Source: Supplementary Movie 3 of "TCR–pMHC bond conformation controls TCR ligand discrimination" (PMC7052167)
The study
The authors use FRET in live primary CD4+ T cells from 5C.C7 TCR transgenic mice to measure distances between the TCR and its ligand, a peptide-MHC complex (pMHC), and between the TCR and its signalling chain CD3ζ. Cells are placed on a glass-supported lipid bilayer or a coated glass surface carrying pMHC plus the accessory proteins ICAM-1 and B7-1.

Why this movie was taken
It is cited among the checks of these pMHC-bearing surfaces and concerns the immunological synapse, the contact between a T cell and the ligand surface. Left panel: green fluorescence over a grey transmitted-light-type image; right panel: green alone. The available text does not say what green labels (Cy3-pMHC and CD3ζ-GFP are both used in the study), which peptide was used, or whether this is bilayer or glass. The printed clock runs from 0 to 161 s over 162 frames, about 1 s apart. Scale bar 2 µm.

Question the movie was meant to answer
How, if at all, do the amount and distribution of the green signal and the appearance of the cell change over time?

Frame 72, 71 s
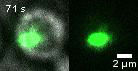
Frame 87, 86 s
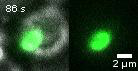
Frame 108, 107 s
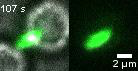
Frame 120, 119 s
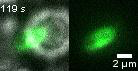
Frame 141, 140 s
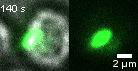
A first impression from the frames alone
The cell body moves and pivots while its dense labelled cluster stays almost fixed over the surface. Seen: from 69 s the body shifts while the cluster hardly moves. The notes put their centres 0.7 µm apart at 65 s and about 4 µm apart at 158 s, with the body swinging back at times (109, 130-140 s). The offset changes with time, so a constant registration error between the transmitted and fluorescence images cannot explain it. Known: TCR-pMHC bonds and LFA-1 can hold a contact, and synapses can break symmetry when T cells move. Inference: a small, strong adhesive patch may tether a cell that never spread, so anchoring and spreading would be separable here. Tilt of a tall cell, or bodies drifting in moving medium, could give the same picture.

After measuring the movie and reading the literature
One T cell's body shifts off its cluster
In one filmed T cell, after the glowing label gathers into one compact patch, the body of the cell shifts about 3.6 µm and swings slowly around the patch while the patch itself moves less than 1 µm; what holds the patch and what moves the body were not tested.

What is missing comes first. Whether the patch holds the cell needs height or 3D imaging, reflection imaging, LFA-1 block, null pMHC or a known force. None can be run on this file. All that follows is from 1 of 1 cell; 0 of 5 other movies opened can test repetition.

A T cell that recognises its ligand normally flattens over it and gathers receptors beneath its middle. Here the label condenses into one patch by about 55 s but the cell does not spread. I tracked the transmitted-light ring and the green patch separately. Between about 60 and 160 s the body centre travels about 3.6 µm and the patch about 0.8 µm. Their offset rises from about 0.5 µm to 3.0 at 98 s, falls to 1.8 at 128 s and reaches 3.4 at 158 s; the body's bearing swings from +47° to -12°. Step movements are not positively correlated, and at the extremes nearly half of the patch lies outside the body circle. The first reader's observation is confirmed in this cell; 4 µm was somewhat high.

Several measurements weaken the mechanism. The patch drifts a little in the body's direction and its axis turns before about 98 s. A second green spot correlates with the body (r = 0.93, 0.73), but over 13 frames and with less than half the body's movement. A neighbour partly moves with the body (r = 0.47, 0.42, noisy), so a shared push or drift is not excluded. Patch brightness and sharpness fluctuate, which fits tilt. No membrane foot could be shown under the protruding green. A constant channel offset is excluded, because the offset changes and reverses.

The simplest reading, about even odds, is that the cell is held at or near the patch while its body rocks or is pushed around it. Tethering by the patch, tilt of a tall cell and early kinapse behaviour cannot be told apart.

The paper calls the movie only 'Synapse formation'. The passages read and Figs 1 and 4 do not report body displacement; Figs 2, 3, 5-7 were not opened, and Fig. S2 was not provided.

The nearest known result is PMC6128830: T cells on bilayers leave TCR-rich microvillar particles behind as they move. Synapse symmetry breaking (PMC7049817) and motile cells held for hours on stimulatory spots (PMC5775504) are related. What remains new is one description: a body swinging about its own single cluster. One cell and no cause: modest interest.

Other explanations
1. Kinapse or symmetry breaking, the cell actively moving off its central cluster and perhaps leaving TCR-rich membrane (about 20%). For: net offset of about 3 µm, green outside the body, pointed body outlines at times such as 127 and 139-142 s. Against: mostly round body, reversal at 107-130 s, no visible lamella; the cell had not clearly left by 161 s.
2. Tilt or rolling of a tall round cell, the ring being imaged above the contact (about 20% as the full account, likely contributes). For: brightness and focus changes at 92-98 and 119 s, changing patch axis at 67-97 s, only partial following by the second spot. Against: up to 46% of the patch lies outside the body circle. No 3D data, so not excluded.
3. Instrument drift or time-varying channel misregistration (about 10%). A constant error is excluded. Stage drift would move both channels. Transmitted-only motion is not fully excluded: the neighbour partly co-moves and the second spot is a weak control.
4. Saturation hiding patch motion: unlikely. It hides intensity, but outlines at thresholds 120 and half-maximum give similar positions.

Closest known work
Nearest: PMC6128830 (opened, passages). OTII CD4 T cells on pMHC/ICAM-1 bilayers leave TCR-positive microvillar particles behind in kinapse mode; moving cells show microvillar tails and bridges on DCs. Same: TCR-rich material stays on the surface as the body moves. Differs: many small particles (20-500 nm) from migrating cells; here one patch about 2-3 µm across and no proven release. Left as new: only the description of one cell whose body swings about its single central cluster.
PMC7049817 (opened, passages): synapses lose actin foci and break symmetry between 5 and 20 min. Differs: spread, polarising cells; no pivot in the passages read.
PMC5775504 (opened, passages): motile kinapses stay hours on cell-sized stimulatory spots. Differs: the anchor is patterned.
PMC3421155 (opened, passages): Myh9-depleted cells show symmetry breaking and motility on bilayers. Differs: they form no cSMAC.
PMC6748831 (not opened; abstract): TCR-enriched ectosomes bud onto bilayers.

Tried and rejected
- Independent per-frame body fits jumped (for example at 142 and 157); replaced by the path-penalised tracker, which uses a fixed radius and cannot itself test radius.
- Threshold-60 centroid merged the second spot after 145 s and gave a cluster range of 1.2 µm; replaced by half-maximum (range 0.72/0.65 µm).
- Grey stalk under the protruding green: overlay bleed adds about 53 grey levels in red and blue. After subtraction it was darker than the flanks (10-21 versus 22-35), so no foot is shown. A faint band left of the cell at 157-161 s may be another cell or debris.
- Neighbour drift: noisy, modest positive co-motion; neither shown nor excluded.
- Haze in the body versus outside, 70-142 s, was higher on the body side, but the elongated cluster can cause this; not used.
- Cluster stability in MOESM6: apparent range 3.4 and 10.2 px at 40-88, without body reference and with label-masked thresholding; it does not confirm that central clusters stay fixed, and was not used.
- Tracker noise floor was not measured; no calls remained.

